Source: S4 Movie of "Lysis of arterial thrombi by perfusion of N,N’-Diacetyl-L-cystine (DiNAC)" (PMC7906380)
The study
The authors grow platelet-rich "white" clots from whole pig blood in a narrowed glass tube under arterial flow, then perfuse known or proposed thrombolytic agents and compare them with a saline (PBS) control.

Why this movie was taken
It shows one test of tPA, the thrombolytic in clinical use. Lightly heparinised pig blood is driven by a syringe pump through a glass capillary (inner diameter 1.5 mm) with a stenosis (60-80% diameter reduction) coated with fibrillar collagen; initial wall shear rate there is 3,500 per s. Blood flows until upstream pressure has risen by 30 mmHg, then recombinant human tPA (20 µg/mL in PBS) is perfused at 1 mL/min for an hour. Single view through a dissecting microscope with a camera, 5 images per s; no fluorescent marker is described. A label reads "tPA perfusion" with an arrow pointing right, and "140x video speed" for that part; the speed of the blood part is not known here. No clock or scale bar is visible in the frames seen.

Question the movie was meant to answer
What happens at the stenosis during blood perfusion, and does the material there change during tPA perfusion?

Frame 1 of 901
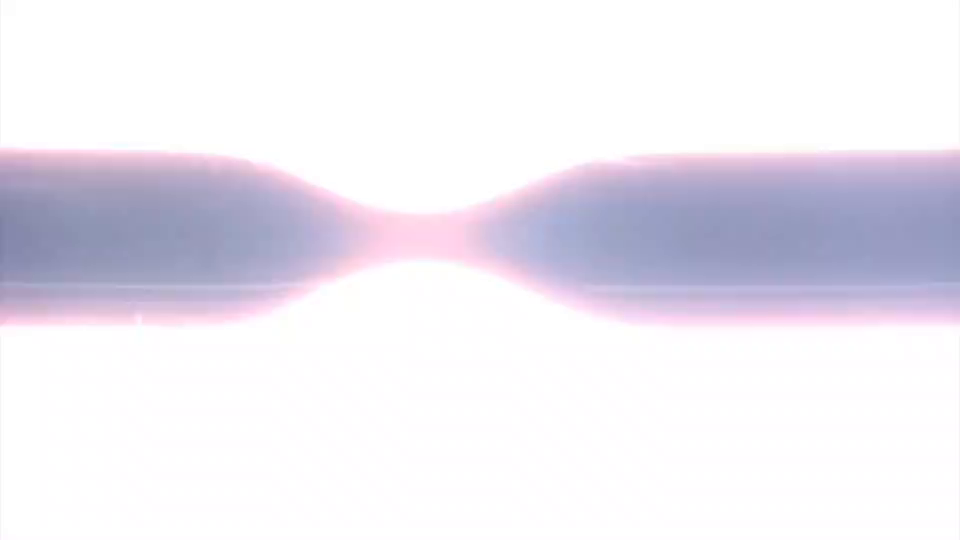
Flowing whole blood fills the capillary on both sides of the collagen-coated stenosis, and the throat is still open, with no platelet mass visible. Red cells provide the contrast by absorbing light. The throat narrows to a little under a third of the tube's width, so the blood layer there is thin and transmits more light. The whole frame is also washed out by the opening fade. That paleness should not be read as clot, although a first film of platelets on the wall would be too thin to resolve here.

The throat stands in for a ruptured plaque in a narrowed artery. In other high-shear work, plasma von Willebrand factor binds exposed collagen, unfolds under shear and catches passing platelets through GPIb. The platelets then activate, and integrin αIIbβ3 links them to one another through von Willebrand factor and fibrinogen. Such clots are rich in platelets and poor in red cells (PMC6863762), so a growing one should appear as pale material displacing the absorbing blood. Light heparin restrains thrombin and so probably limits fibrin.

That sets up the test. tPA converts plasminogen to plasmin, which cuts fibrin, so a clot held mainly by platelet–von Willebrand factor bonds may offer it little to digest. Perfusion in PBS also supplies no fresh plasminogen, leaving only what the clot has trapped.

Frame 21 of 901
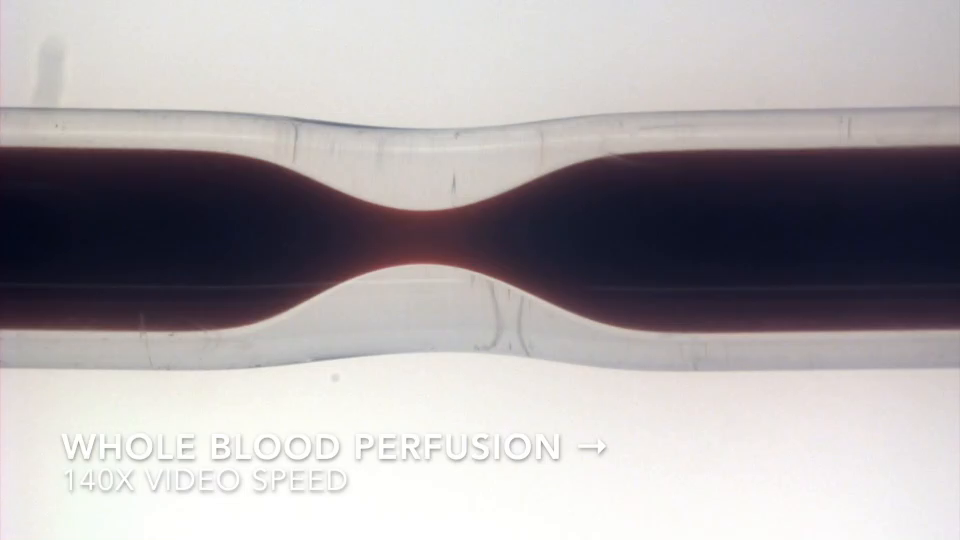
The blood is still running through an open throat, and no platelet mass is visible yet: once the opening fade clears, the lumen outline stays the same throughout and the red-cell absorption barely changes. The throat is redder and less opaque than the rest of the tube because the blood layer there is thinner, and its edges remain smooth against the glass. It measures about 0.43 mm across in the 1.5 mm tube, so this is about a 70% stenosis.

The on-screen label puts this blood phase at 140x, so these 20 frames probably span about a minute and a half at 30 frames per second. In other high-shear work, thrombi show a lag while von Willebrand factor coats the collagen and a first few platelets stick and activate, before rapid build-up (PMC7596481). That is probably happening here, but a layer a few micrometres thick would not show at this magnification.

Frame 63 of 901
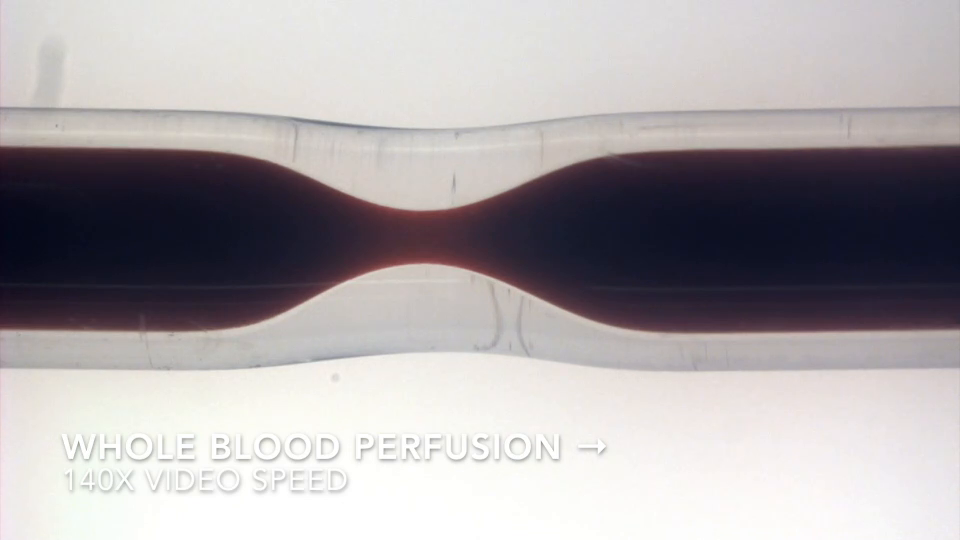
Platelets have probably begun to coat the collagen in the throat, though the evidence is still faint. Along both walls of the narrowest part and just upstream, the margin of the blood has become a slightly brighter red than the core, where at the start of this interval the throat was more evenly tinted. A thin platelet layer would do this by displacing red cells from the light path near the wall. The shift is small and gradual, and a change in red-cell distribution or in exposure could also contribute, so I would not yet call it a clot.

The lumen shows no pale mass protruding into it, and blood still fills the throat. At a typical 30 frames per second, this interval covers about three minutes. That would fit the lag seen in other high-shear work, when von Willebrand factor and the first adherent platelets prepare the surface for faster capture.

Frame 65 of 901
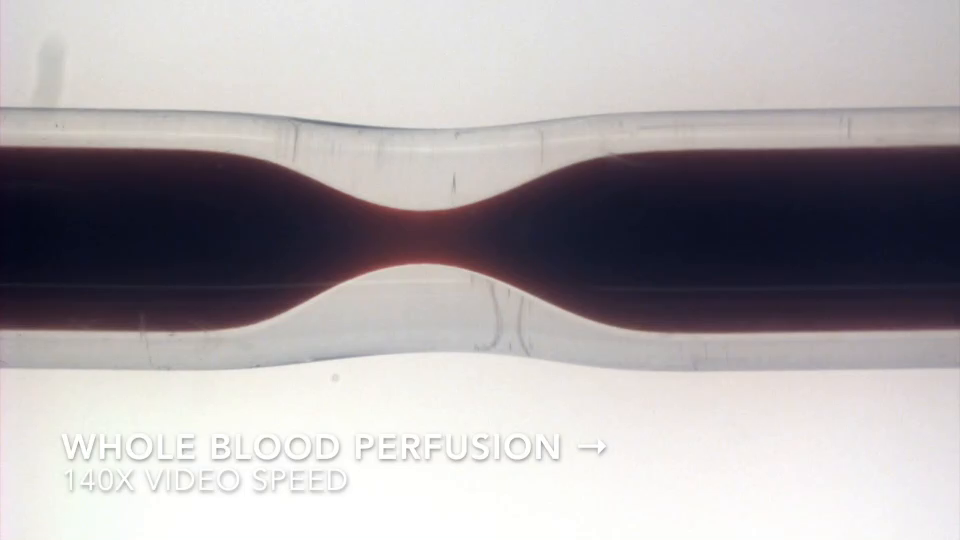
The stenosis did not visibly change in this short step, which lasts roughly ten seconds of real time if playback is 30 frames per second. Blood still fills an open throat, its edge lies smoothly against the glass, and no pale platelet mass projects into the lumen.

The slightly brighter margin along both walls of the throat is still there, at about the same strength, while the margins of the wide segments on either side look as they did at the start. A change in exposure should have lightened all of them together. The local brightening therefore still fits a thin platelet layer building on the collagen, where it displaces red cells from the light path, although a change in how red cells distribute in the throat is not excluded. Growth that slow would not be expected to show over ten seconds, and platelets may be adhering in a layer too thin to resolve.

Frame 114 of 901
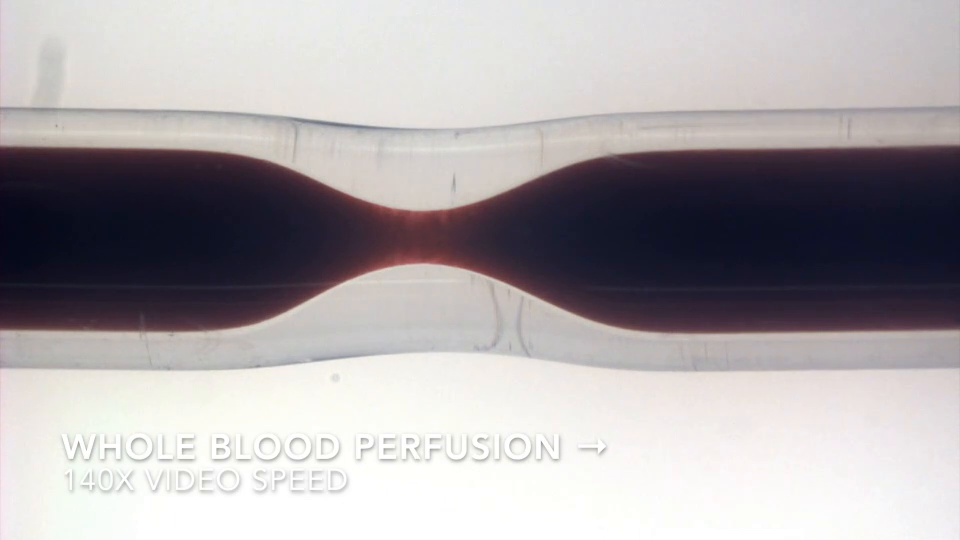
Platelets have probably now built their first resolvable aggregates on the collagen in the throat. The brighter margins noted before keep strengthening, and the evenly tinted blood there has become mottled, with small lighter patches and short streaks, mainly along both walls of the narrowest part and just upstream. The patches are faint at first and become clear only late in the interval, while the wide segments on either side do not change. That local, building pattern argues against an exposure shift, and suits platelet masses displacing red cells from an already thin blood layer.

The position fits capture where shear is highest. In other high-shear work, unfolded von Willebrand factor tethers platelets faster than they detach, and each activated layer recruits the next. The patchiness suggests separate attachment sites rather than a uniform film. Blood still fills the throat and its outline has hardly narrowed. At 30 frames per second, this interval lasts nearly four minutes, and the lag is probably ending.

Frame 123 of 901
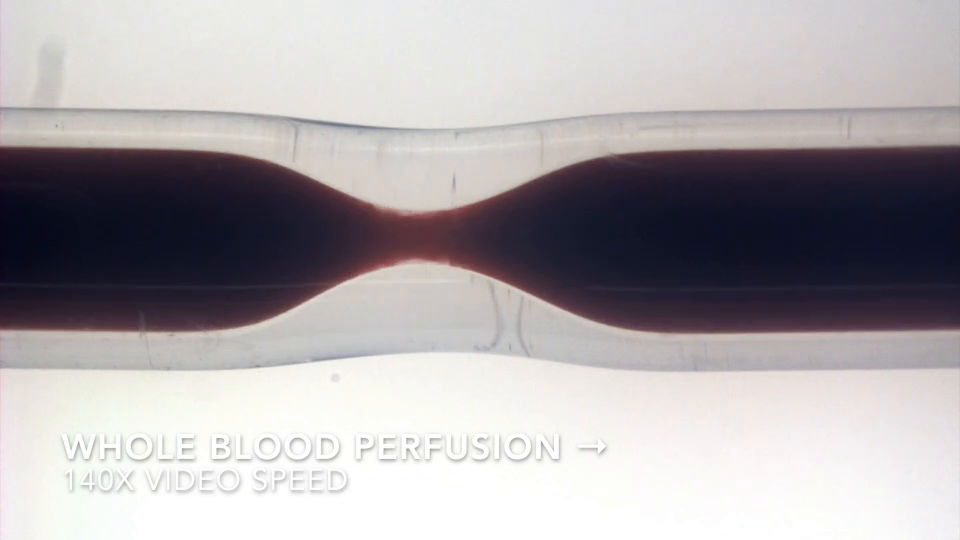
A red-cell-free plug briefly filled the throat, then blood passed through again, leaving thicker and rougher walls behind. The throat still held mottled blood shortly before the grey, grainy plug appeared just upstream and in the narrowest part. Its downstream edge advanced with the flow, and then it was gone. If playback is 30 frames per second, this took under half a minute.

The column of blood in the throat came back narrower, by about 30 µm out of 440 µm, after hardly narrowing at all in the minutes before. Its edge is now irregular along both walls, where it was smooth. So the wall layer thickened in a step rather than by slow growth alone, and it persists with blood flowing past, which makes attached platelet aggregates likely.

Platelets adding one by one from the faint patches described earlier would probably not fill the lumen so suddenly. A loose platelet mass could have lodged, broken through and left part of itself on the walls, but the nearly square ends also suit a bubble or clear fluid that pushed blood aside and pressed or exposed platelets already on the glass. The movie does not settle which. The lumen remains open.

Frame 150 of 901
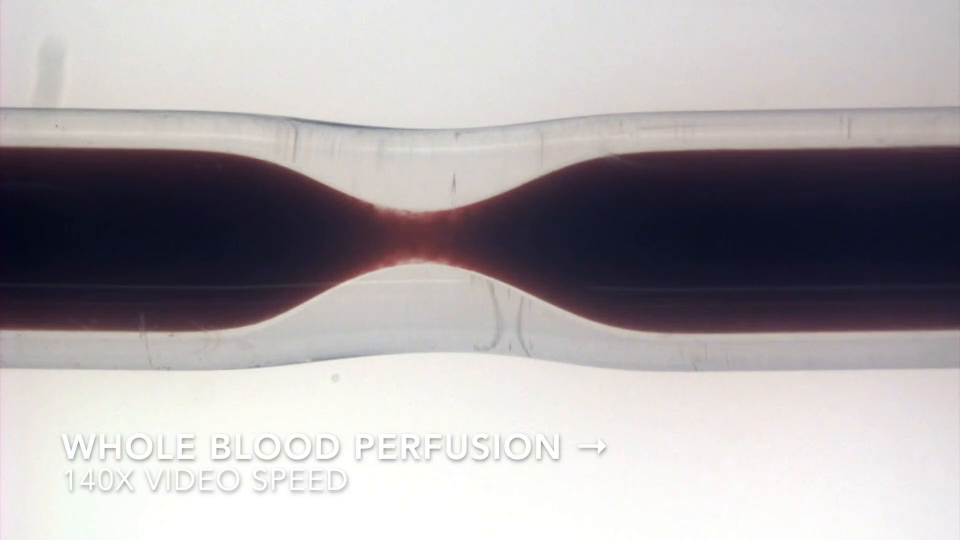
The platelet aggregates in the throat have become a visible mural thrombus and keep thickening, mainly inward and through the depth of the tube. The outer edge of the blood, which stepped away from the glass when the plug passed, stays where it was for the whole interval. Inside that edge, the pale, lumpy margin along both walls broadens, the dark core of blood shrinks by roughly a tenth, and slightly more light passes through the middle of the throat, while the wide segments stay unchanged. The deposits persist and thicken gradually over about two minutes (at 30 frames per second). That makes them attached, growing material rather than residue of the passing plug, and strengthens the earlier reading of platelet aggregates.

The pale material excludes most red cells, as expected of a platelet-rich clot. Growth is now probably mostly platelet on platelet: in other high-shear work, von Willebrand factor on already bound platelets captures new ones through GPIb, and αIIbβ3 then secures them. Blood still crosses the throat's centre, also looking mottled, perhaps because aggregates on the near and far walls thin the blood layer. Narrowing should raise local shear and upstream pressure, but neither is measured in this view.

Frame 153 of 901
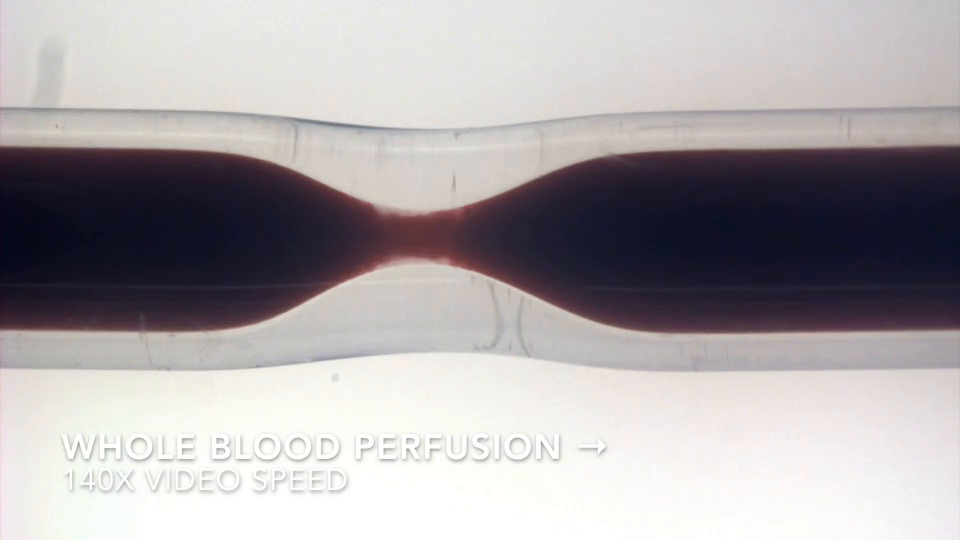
A second red-cell-free plug has passed through the throat, and the wall deposits are thicker after it, not stripped. A grey, grainy segment with nearly square ends fills the narrowest part and its upstream approach, and blood is back within about ten seconds at 30 frames per second. The blood column then returns narrower again, by about 25 µm out of 410 µm, and the pale deposit has a sharper step at its upstream edge. After the first plug the wall layer also thickened abruptly, so the plugs, and not only steady capture, are adding to or reshaping the thrombus.

A bubble is possible, but the plug is greyest along its axis, where the lumen is deepest, and has no dark side rim. Loose bubbles in a companion run of this study have dark rims and clear centres. A platelet mass that lodged, broke through and left some of itself behind would fit the grey grain and the thicker walls. A bubble pressing soft aggregates against the glass could also thicken the layer. At the stated shear, unimpeded fluid should cross the throat in a fraction of a second, so the plug probably stuck briefly.

The mid-throat blood is a little more evenly tinted than before, so some loose aggregates on the near and far walls may have been lost. The side-wall platelets are evidently anchored firmly enough, probably through collagen and αIIbβ3 bonds, to survive the disturbance.

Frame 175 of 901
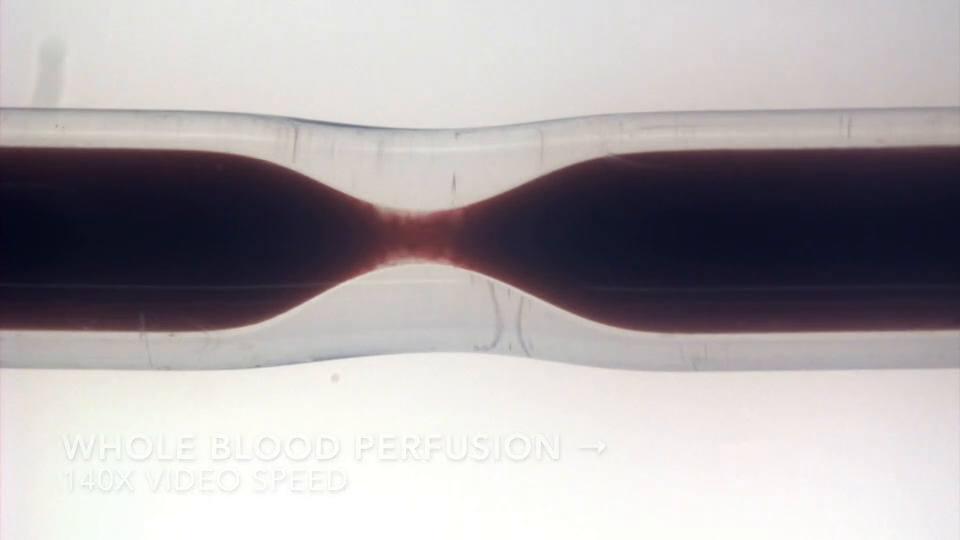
The thrombus kept growing after the second plug, so the collagen-coated throat still captures platelets. Pale, lumpy deposits thicken inward along both walls of the narrowest part, and the blood edge there becomes toothed, although its outer limit against the glass hardly moves. The mid-throat blood, fairly evenly tinted just after the plug, turns mottled again, and its darker, ragged core of red cells narrows by more than a tenth. This develops gradually over about 100 seconds at 30 frames per second, while the wide segments stay nearly the same, so it looks like accumulation at the stenosis rather than another passing plug.

The core shrinks faster than it did between the two plugs, so growth seems to be speeding up. Platelets already on the wall, with von Willebrand factor on their surfaces, probably serve as a ready base, higher local shear in the narrowed channel may speed capture, and ADP and thromboxane released by activated platelets may help recruit more. The toothed edge suggests that separate aggregates protrude into the stream and catch passing platelets, though the projection cannot show their depth. Blood still fills the central channel, so the throat is not occluded.

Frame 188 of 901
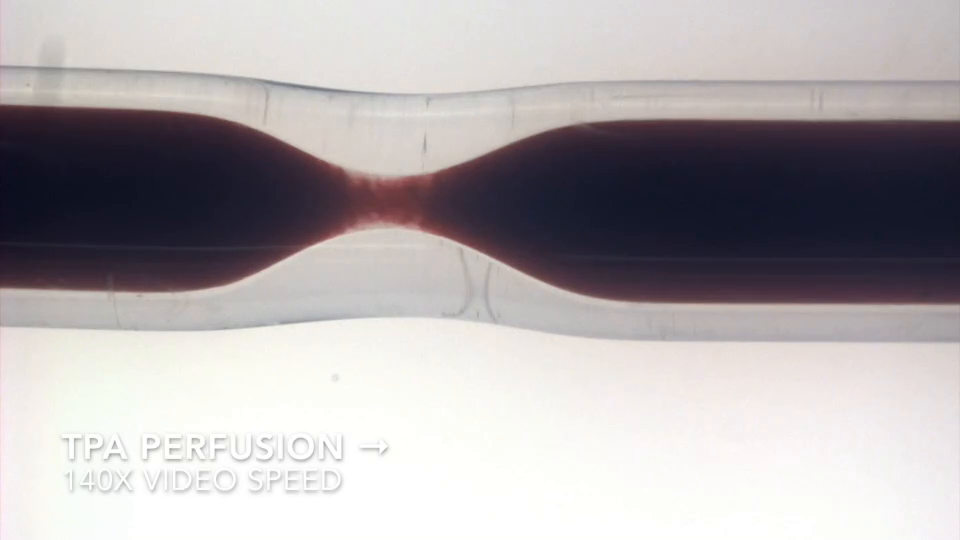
The system is being switched from blood to tPA, but the drug has not visibly reached the thrombus: the label now announces tPA, while dense red cells still fill the capillary on both sides of the throat. The capillary shifts abruptly and then settles, as expected if the tubing was handled during the change.

The thrombus came through this with little visible change. Pale, lumpy deposits still line both walls of the throat and its upstream approach, around a mottled core of blood, with no clear loss or growth. Platelet–collagen and platelet–platelet bonds evidently hold against this handling, though it does not test them against sustained flow.

By the protocol, the switch means upstream pressure had risen by 30 mmHg, so a partly open thrombus was enough to add resistance. Once clear fluid arrives, the blood will wash out and contrast will change sharply. That clearing should not be read as lysis; only loss of the wall deposits would count.

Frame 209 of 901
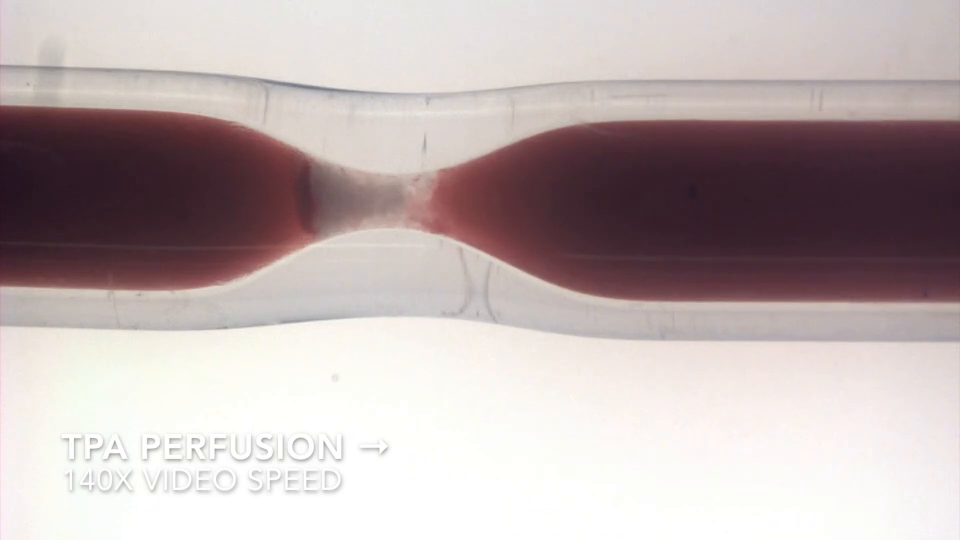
Blood is probably being diluted at the stenosis as the lines change over, and the thrombus that becomes easier to see shows no clear sign of lysis. Absorption drops along the whole capillary early on, within about ten seconds at 30 frames per second, while the background stays the same, so incoming PBS is the likely cause. With less red-cell masking, pale platelet deposits appear along both walls around a narrow strand of blood, ending in a sharp step at the throat's exit. This need not mean new growth.

A grey plug then appears in the upstream throat and stays nearly in place, its downstream end reaching further along the throat. Its dark, curved upstream edge suits an air–liquid meniscus, so a bubble may have entered at the switch and lodged against the narrowed lumen. Its body is greyest in the middle and lacks dark side rims, so a shifted platelet mass with red cells packed against its upstream face is also possible. At 1 mL/min, freely flowing clear fluid should flush this short field within seconds, yet red cells persist. Flow may be impeded or dead volume still arriving, so tPA's contact with the clot remains uncertain.

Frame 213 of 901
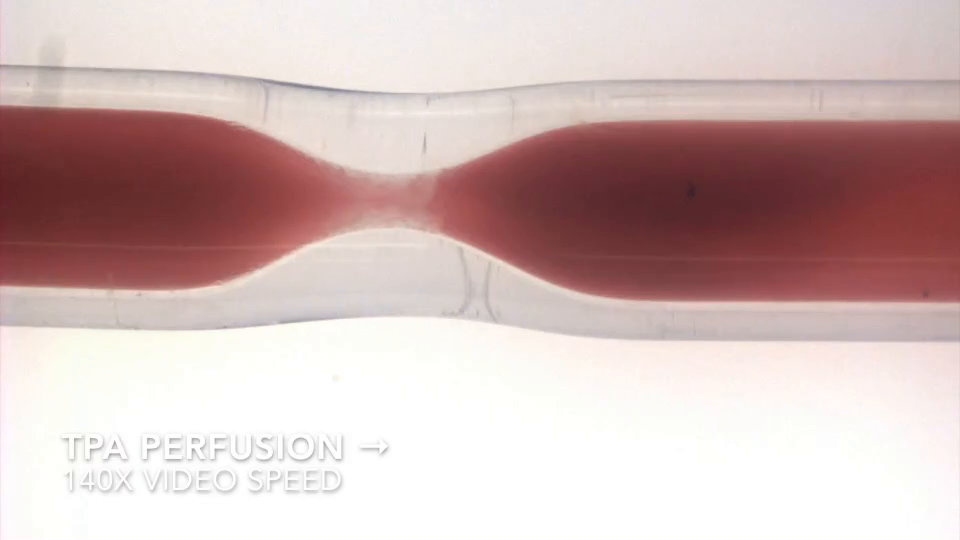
Flow through the throat has probably resumed, letting PBS dilute the blood while the thrombus stays attached. The lodged plug holds still at first, then is gone within a few seconds (at 30 frames per second). In that same step the blood lightens on both sides of the throat. That coincidence suggests the plug had been holding back flow until pressure pushed it out. A trapped bubble or a platelet mass could both do this, and its exit was not caught. The downstream blood is unevenly diluted, paler farther along and darker nearer the throat, as expected if clearer fluid jets through and mixes slowly with retained blood.

Pale platelet deposits still line both walls around a narrow strand of diluted blood, with the sharp step at the throat's exit still present. The main platelet mass therefore probably survived the plug's passage, though small losses could be hidden. Some tPA may now be arriving, but its concentration at the clot is unknown, and this clearing is washout of red cells, not lysis.

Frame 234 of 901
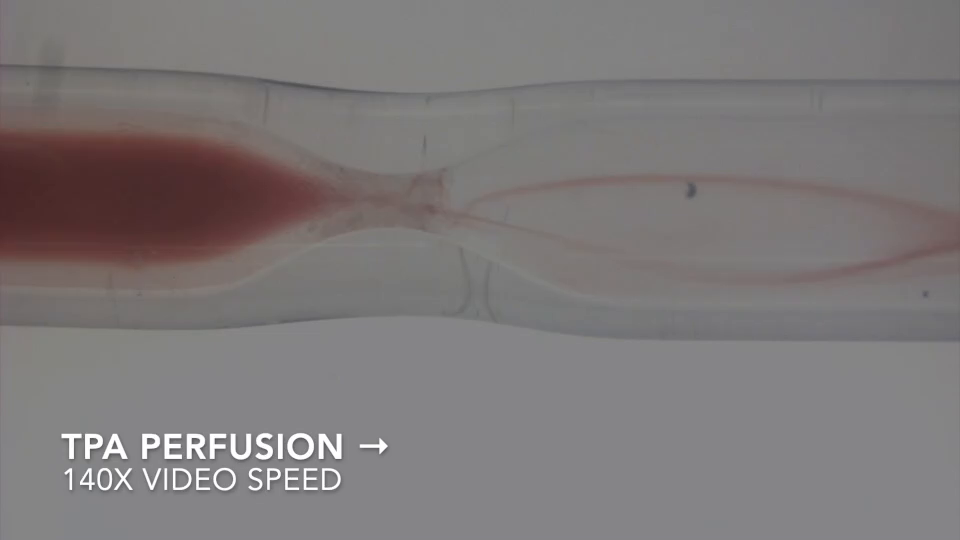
The perfusate is now washing through the stenosis, so tPA is probably reaching the thrombus, which remains attached. Over about 100 seconds (at 30 frames per second), the downstream segment changes from dense blood to nearly clear fluid, fastest early on, leaving red-cell threads that start at the throat and hold their looping paths. Their stability suggests steady laminar flow through a small, irregular channel in the platelet mass, which splits the stream. A red-cell pocket by the downstream wall clears more slowly, as expected in recirculating flow.

Upstream, a dense blood core persists and narrows inside a clearer margin. If the view is from above, these may be red cells settled on the tube floor, with lighter PBS running over them and drawing some off.

With little blood masking it, the thrombus shows as a grainy, pink-stained lining with a ragged lip at the throat's exit. It shows no clear loss, so this is still washout rather than lysis. The final darkening is a video edit.

